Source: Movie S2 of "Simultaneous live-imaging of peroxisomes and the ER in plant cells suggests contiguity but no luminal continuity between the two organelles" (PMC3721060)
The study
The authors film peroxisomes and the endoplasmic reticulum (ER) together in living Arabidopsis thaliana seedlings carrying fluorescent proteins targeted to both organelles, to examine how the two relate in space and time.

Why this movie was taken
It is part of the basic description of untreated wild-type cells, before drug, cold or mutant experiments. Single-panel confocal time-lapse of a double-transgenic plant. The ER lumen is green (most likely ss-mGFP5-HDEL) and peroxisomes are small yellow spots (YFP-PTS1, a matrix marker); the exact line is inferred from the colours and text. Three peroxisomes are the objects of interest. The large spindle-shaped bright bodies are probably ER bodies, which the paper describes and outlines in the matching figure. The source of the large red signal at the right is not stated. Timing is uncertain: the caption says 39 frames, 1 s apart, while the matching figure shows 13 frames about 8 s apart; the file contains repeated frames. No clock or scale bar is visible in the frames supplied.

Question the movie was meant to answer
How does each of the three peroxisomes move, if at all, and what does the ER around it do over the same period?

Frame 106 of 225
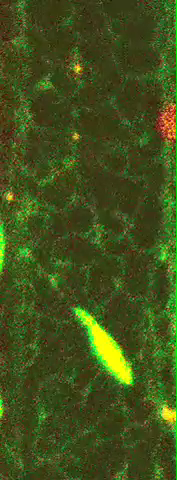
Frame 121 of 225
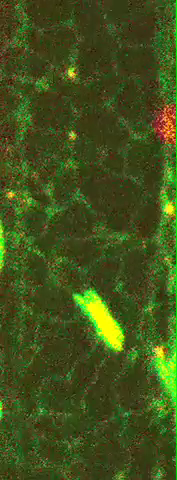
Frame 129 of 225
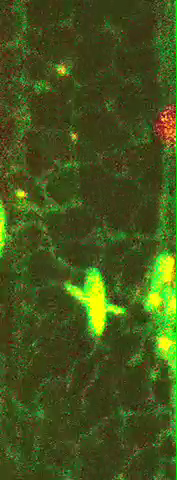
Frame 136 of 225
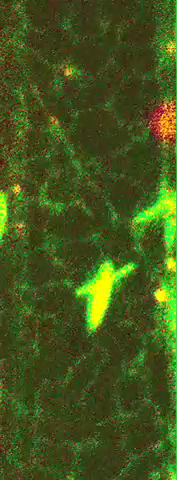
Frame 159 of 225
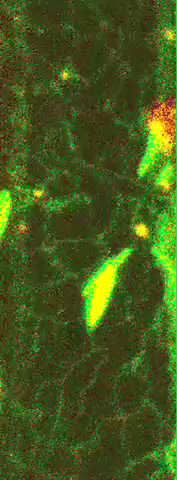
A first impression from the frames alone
Two touching or overlapping ER bodies rotate in opposite senses, cross, and realign along the mirror-image diagonal. The frames show the pair sharing one diagonal at 121, crossed at 129 and 136, and nearly aligned on the opposite diagonal by 144. The slender body swings its inner end up the cell, while the large body turns the other way about its middle with little net travel. One simple shear flow from the nearby marginal stream should turn both rods the same way. Upward flow at that margin would fit the slender body's rotation but not the large one's. This is stronger evidence against passive drag than the notes gave. Separate pulls on the ends, different depths, or a hinge-like contact are inferences. The final shared angle resembles that of the thin ER tubules lying below the pair, so both may have adopted a newly dominant actin direction.

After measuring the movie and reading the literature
Two crossed ER bodies turn opposite ways
In one event in one plant cell, two overlapping rod-shaped ER bodies that had pointed the same way swung apart in opposite directions and came to rest leaning the other way, just as a bright mass of endoplasmic reticulum passed along the cell edge; what turned them is not shown.

ER bodies are rod-shaped swellings of the endoplasmic reticulum (ER). In one untreated cell a broad and a slender one lay on top of each other, leaning the same way. As a bright ER mass ran up the margin, they opened like scissors. This was seen once: one pair, one cell, five exposures out of 30 distinct ones.

What could not be tested comes first. There is no depth information, no actin marker, no inhibitor and no faster imaging, so the cause is open. The one tether test available was mixed. A line of ER from the pair to the margin stood out before the turn (exposures 114 and 121) and after it (151), but not at 129, 136 or 144, when the slender body swung and settled. Nor does margin brightness predict turning: over 23 exposures the correlation is nil, and the largest turn of all, by another body, came while the margin was dim.

The opposite turning itself is real. The large body went clockwise from 121 through about 95 and 77 to 71 degrees and stayed. The slender body went counter-clockwise, from about 125-135 degrees while hidden to 156, 206 and 218. Its length stayed 66-67 pixels, so both arms of the cross are one rod. A hidden turn in the same sense would need steps of about 130-150 degrees; the largest isolated step is 36.

The first reader's details need correcting. The bodies end about 30 degrees apart. The large one rises 28 pixels and tilts in depth. The slender one swings mostly at its marginal end.

One steady simple shear cannot turn two rods oppositely, but a straining flow can, so drag is not excluded. Unequal pulls on the ends are narrowly favoured because the slender body's movement is end-biased and the ER just below stayed still. Passive strain and separate depths remain close rivals. A shared new actin direction is poorly supported.

Opposite turning is not special to contact: two separate bodies did it earlier, by 36 and 6 degrees. None of five other movies showed a second crossing; only Movie 5 had a comparable group.

The source figure shows the pair before and after, without the fully crossed exposure, and uses one body only as a marker of ER rearrangement. The paper mentions ER-body tumbling and stirring under treatments. The nearest proposed mechanism is ER strands pulling plastids several ways. What is left is a single measured example of familiar ER-body tumbling.

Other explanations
1. Passive rotation in a straining or non-uniform flow from the passing mass (0.35). One steady simple shear cannot turn two rods oppositely (established), but a straining flow can, if they start either side of its unstable angle; the start angles, about 122 and 125-135 deg, allow this. For: brightness peak at exposure 129; no visible tether during the swing. Against: static ER below, in that plane only; end-biased motion, though translation can mimic it; no overall brightness-rotation correlation. The flow field itself could not be measured. Hence the first reader's 'stronger evidence against passive drag' is not supported.
2. Different depths with different flow or tracks, contact only apparent (0.2). For: crossing, one body tilts, crossing point slides along the large body from about 0.47 to about 0.2 of its length (inferred from tips), against a fixed hinge. No z data.
3. Both adopt a new actin direction (<0.05). Tubules below lie at 45-54 deg with low coherence (0.12-0.30), already so at 121; the bodies end about 30 deg apart. No actin marker.
4. Splice, identity swap or hidden same-sense turn (<0.03): constant 66 px length and static surroundings argue against it.

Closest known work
Nearest: PMC3721060 (source; opened), which pictures this pair and names ER-body tumbling and stirring in other conditions. Left as new: only the measured opposite sense of two overlapping bodies, in one event. PMC10726010 (opened at keywords): large chloroplasts oscillate and rotate, low displacement perhaps from being pulled in several directions by ER strands; closest mechanism, different organelle. PMC8549183 (opened at keywords): ER-body displacement in wild type and meb mutants; no rotation in those passages. PMC4876836 (opened at keywords): induced protein bodies stay in the ER and are thought to move with it. PMC13680970 (opened at keywords): tests flow against contact effects; suggests ER movement does not generally drag other organelles. PMC4033215 (opened): no match. Older non-open ER-body papers could not be searched.

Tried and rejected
Tether test by brightness along rays from the tips: positive before and after, negative during the swing. Rotation against margin brightness: no correlation, with or without the two event exposures (rho -0.03 and -0.23; steps were entered by hand from checks and mix two bodies early on). First segmentations were cropped or merged the bodies; replaced. Block matching for a flow map gave reliable values only for static patches. Tubule orientation: coherence 0.03-0.32, weak. Fixed-hinge model not favoured. No physical scale used: no bar in the movie. Movie 5 judged by eye, as bodies are saturated and merged.

